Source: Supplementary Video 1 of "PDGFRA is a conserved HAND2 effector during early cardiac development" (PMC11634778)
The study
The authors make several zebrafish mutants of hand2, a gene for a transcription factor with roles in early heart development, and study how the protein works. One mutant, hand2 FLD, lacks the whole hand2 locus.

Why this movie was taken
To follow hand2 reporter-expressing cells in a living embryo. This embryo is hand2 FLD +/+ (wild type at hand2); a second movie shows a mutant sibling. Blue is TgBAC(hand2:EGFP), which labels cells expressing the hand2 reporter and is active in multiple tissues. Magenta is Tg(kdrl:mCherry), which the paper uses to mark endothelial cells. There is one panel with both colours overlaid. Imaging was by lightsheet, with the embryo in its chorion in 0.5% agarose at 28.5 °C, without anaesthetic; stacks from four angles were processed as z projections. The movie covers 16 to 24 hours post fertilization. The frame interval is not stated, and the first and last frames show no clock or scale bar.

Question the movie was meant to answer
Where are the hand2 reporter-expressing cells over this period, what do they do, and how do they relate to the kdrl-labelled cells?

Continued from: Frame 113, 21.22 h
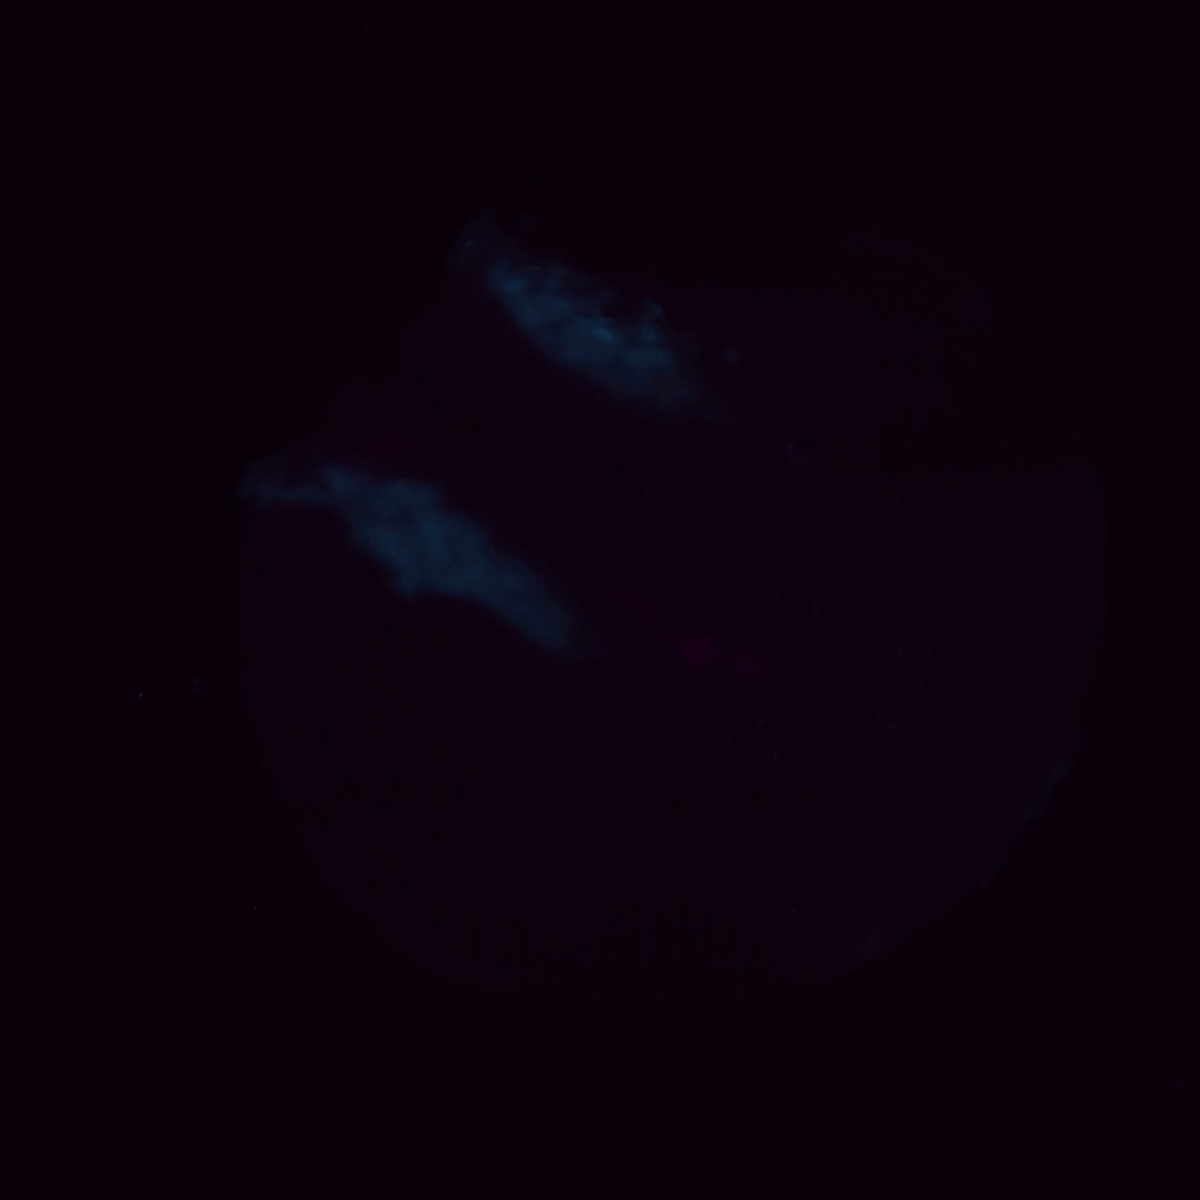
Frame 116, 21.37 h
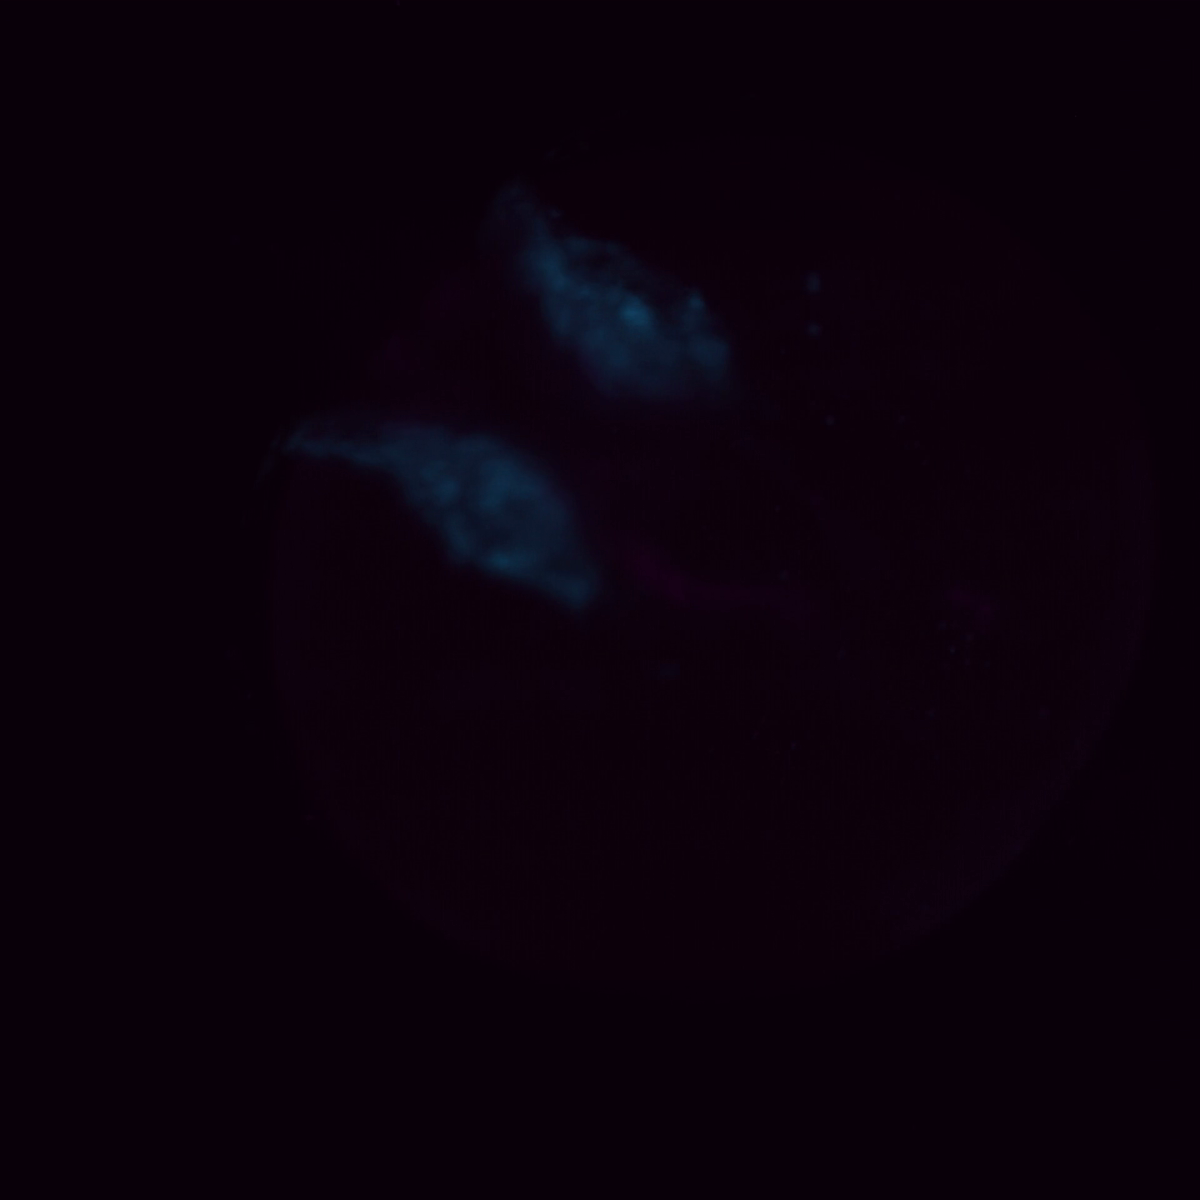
The two hand2 reporter-expressing sheets are beginning their approach to the midline by changing shape: each becomes shorter and broader, and the reporter-free gap narrows while staying open. The broadening is clearest in the half nearer the head, where the medial margins bulge inward, while the trunk-ward ends stay tapered. Medial migration combined with cell rearrangement probably drives this, although embryo rotation may foreshorten the sheets. Dense strands and knots of EGFP sharpen within them, suggesting crowded or overlapping cells; a few separate reporter-positive cells lie beyond one sheet.

The kdrl-labelled patches beyond the other sheet join first into a cord, which then lengthens toward the head, as expected of a forming cranial artery, and a faint partner cord appears later. Angioblasts probably align, with mCherry maturation also helping. The cord's trunk-ward end now lies just beyond the hand2 sheet.

Faint mCherry also appears between the sheets toward the trunk and along their medial edges. These could be endothelial or endocardial precursors, but projection cannot establish contact. This spans roughly half an hour, starting near 16 hpf.

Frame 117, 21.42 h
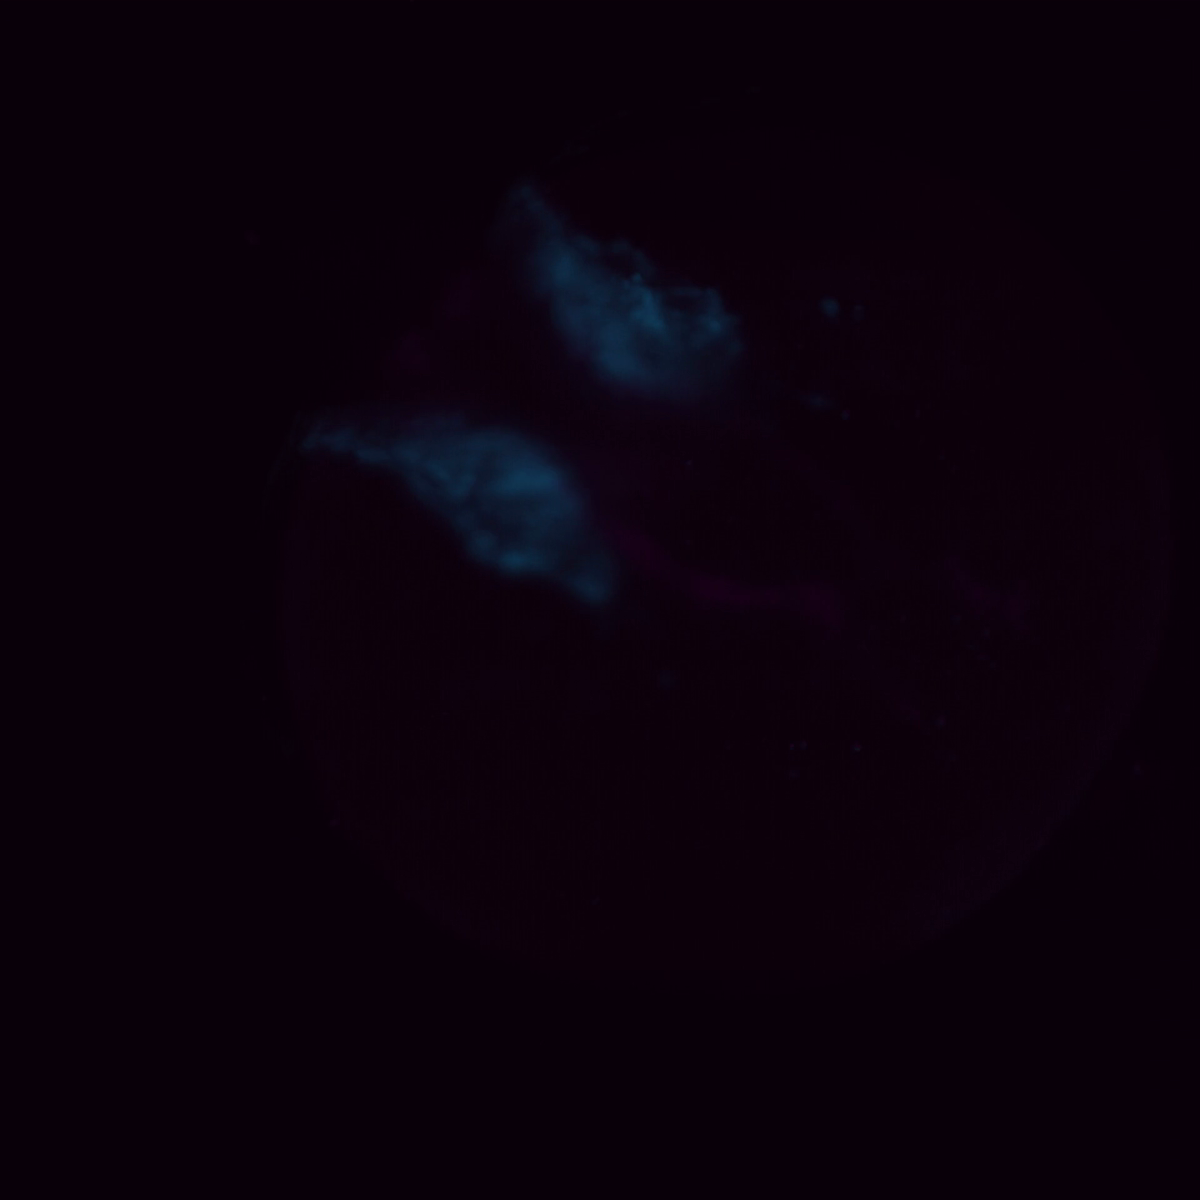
The hand2 reporter-expressing sheets stay separate, and the change here is mostly internal: cells seem to be rearranging within each sheet rather than advancing. The gap between them is about as wide as before. In the sheet beside the better-developed endothelial cord, EGFP gathers into a smoother, denser band along the rounded medial margin, while its tapered ends persist. This probably reflects crowding of cardiac precursors at the midline-facing edge, although a small tilt could stack them in projection. The opposite sheet's lateral margin is more open and scalloped, with strands around reporter-poor spaces, consistent with looser cells there. The detached cells beyond it shift relative to one another, so some may be migrating individually.

The kdrl:mCherry-positive cord remains aligned, with denser segments along it, and its trunk-ward end now lies almost against the hand2 sheet's medial, head-facing edge. The two populations look adjacent rather than mixed, but projection cannot prove contact. Faint mCherry between the sheets toward the trunk persists, still without a clear identity.

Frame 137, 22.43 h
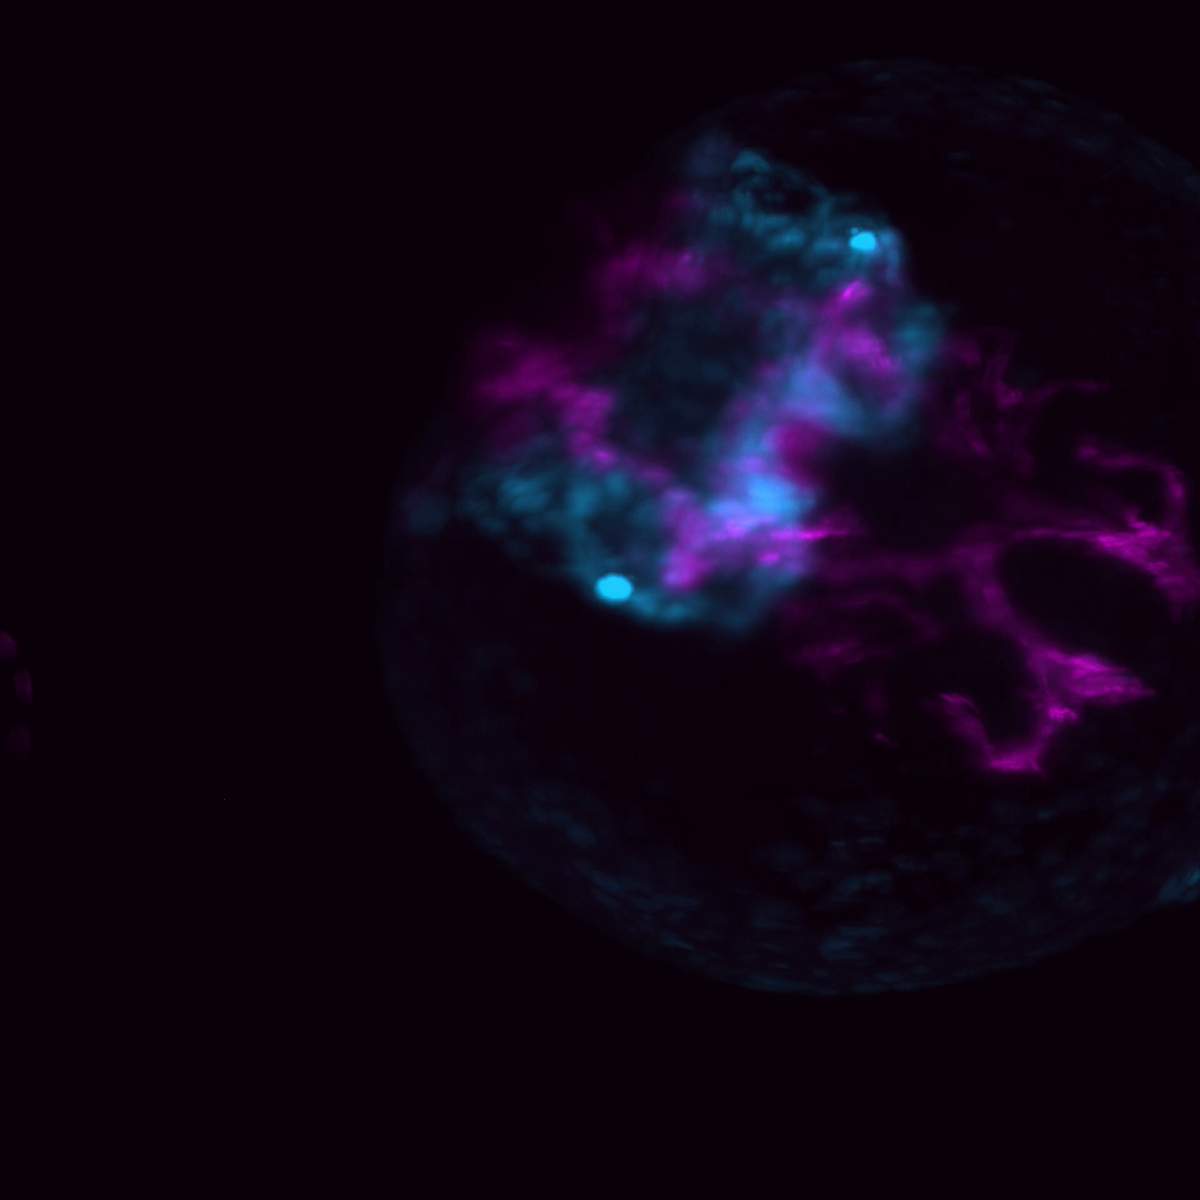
The heart precursors from left and right meet and merge, with endothelial cells already at the meeting point. First, EGFP concentrates at both medial edges; the sheets then close in, and a faint reporter-positive bridge links them at about 17.8 to 18.2 hpf. It thickens into a continuous transverse band, while the lateral parts stay broad and patchy. The open notch faces the head, which fits heart fields fusing at their posterior ends first (PMC5374395), although rotation probably adds to the apparent approach.

kdrl:mCherry-positive cells lie between the sheets before the bridge is clear, then line its head-facing notch and overlap its two ends. They are probably endocardial precursors being enclosed by myocardial precursors; in other work endocardial precursors reach the midline before myocardial fusion (PMC10560569). Mixed signal could mean stacking in depth rather than co-expression. Other endothelial cells form clusters toward the trunk and a branching plexus toward the head, both largely EGFP-free. The transverse endothelial band lies across this heart field, so it probably includes endocardium.

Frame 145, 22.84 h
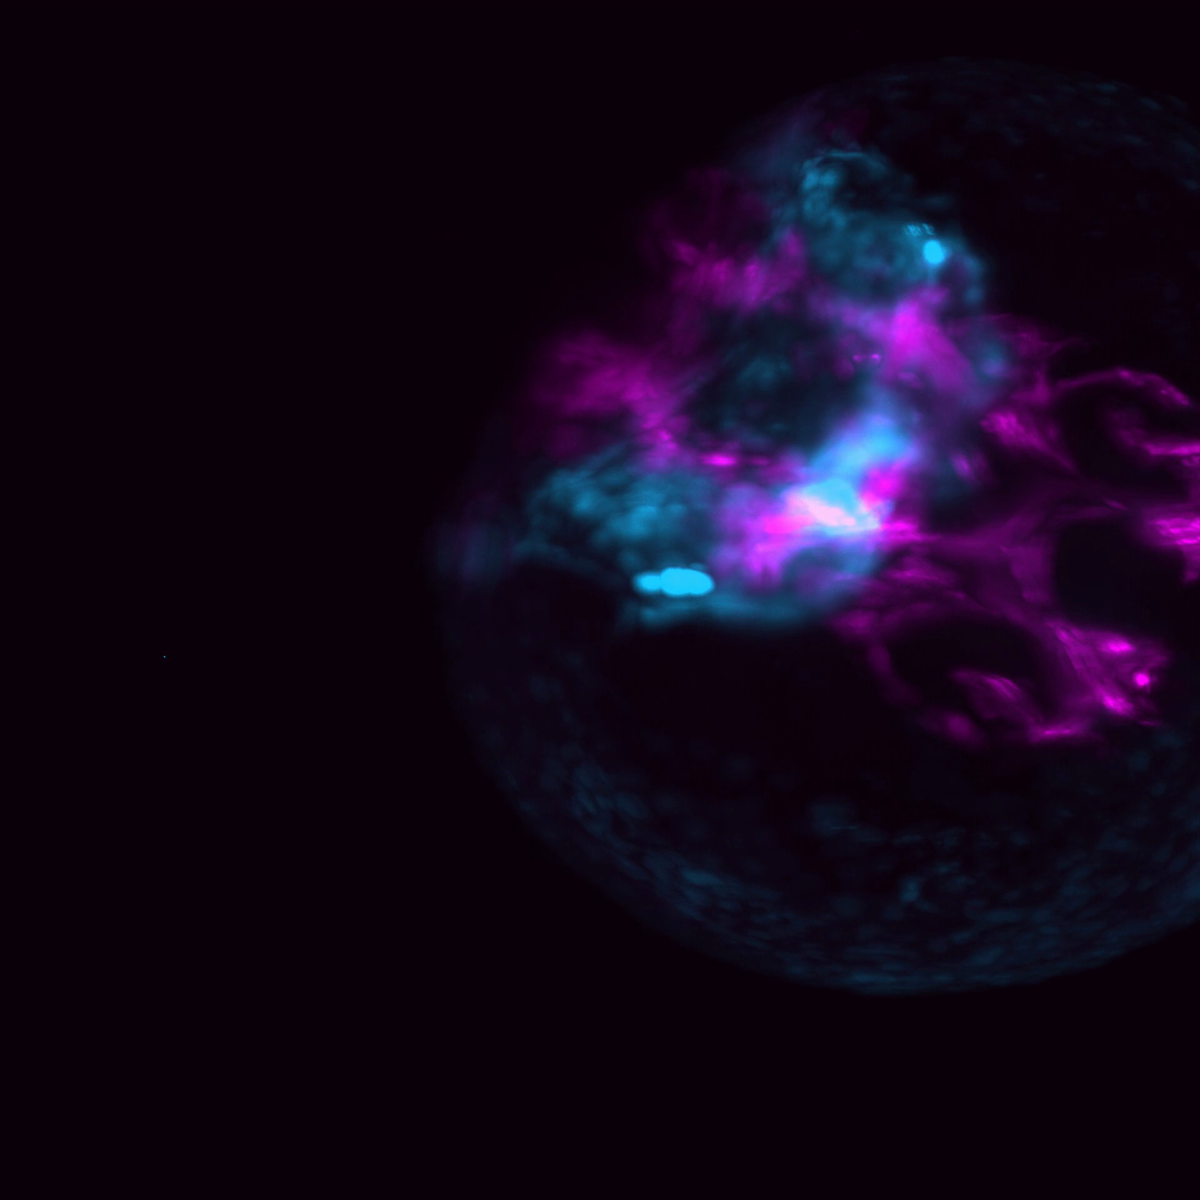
Myocardial and endocardial precursors are probably assembling into a two-layered cardiac cone: the fused hand2 reporter-expressing band compacts into a dense oblique bar as kdrl:mCherry-positive cells gather against and across it. The head-facing notch fills first as EGFP concentrates toward one end of the bar, as expected when the anterior ends of the heart fields close. Flanking mCherry-positive cells then strengthen, and their signal finally overlaps the brightest EGFP. This would fit endocardial cells moving beneath or into the myocardial mass, but stacking in projection, rotation and maturing mCherry could also contribute, and no lumen is resolved.

A second endothelial cluster condenses beyond the bar's other end and stays largely separate, so not every nearby endothelial cell joins the heart. The lateral hand2 sheets remain outside too, including their bright foci. Toward the head, the plexus outlines larger cell-poor spaces, which could hold the optic vesicles, and keeps little EGFP overlap. This is roughly 19.5 to 20.7 hpf.

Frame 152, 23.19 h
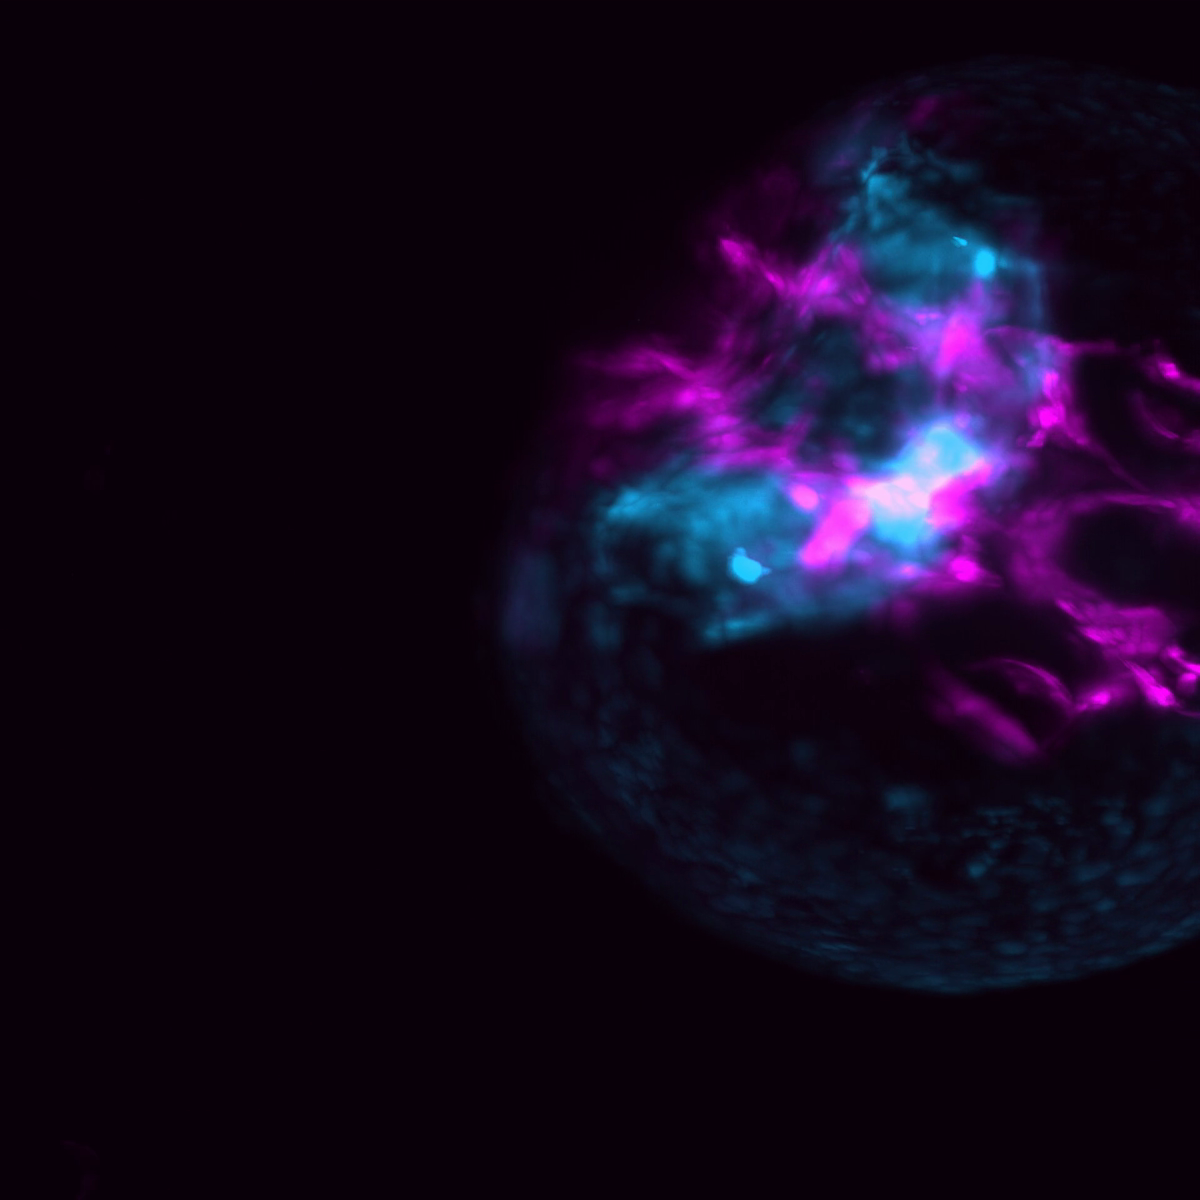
Endocardial precursors are probably consolidating into a continuous strand through the cardiac cone, which would begin to line the future heart tube. The diffuse kdrl:mCherry signal around the hand2 reporter-expressing bar resolves into two compact limbs, one along its head-facing side and one reaching toward a lateral hand2 sheet, joined by an overlap zone within the bar. The outer limb sharpens and thickens most after about 20.8 hpf. The EGFP bar meanwhile becomes stouter, consistent with myocardial cells packing around the endocardium. Early tilting or tube extension could also produce this layout, but rotation and depth overlap remain possible and no lumen is resolved.

The second endothelial cluster stays outside the bar, and the lateral hand2 sheets and their foci largely keep their places relative to it. Endothelial cells on the trunk-ward side become clearer branches. Toward the head, cords near the heart thin or fade as a compact spot brightens, which may be remodelling of the cranial plexus, although changing orientation may contribute. This is about 20.7 to 21.7 hpf.

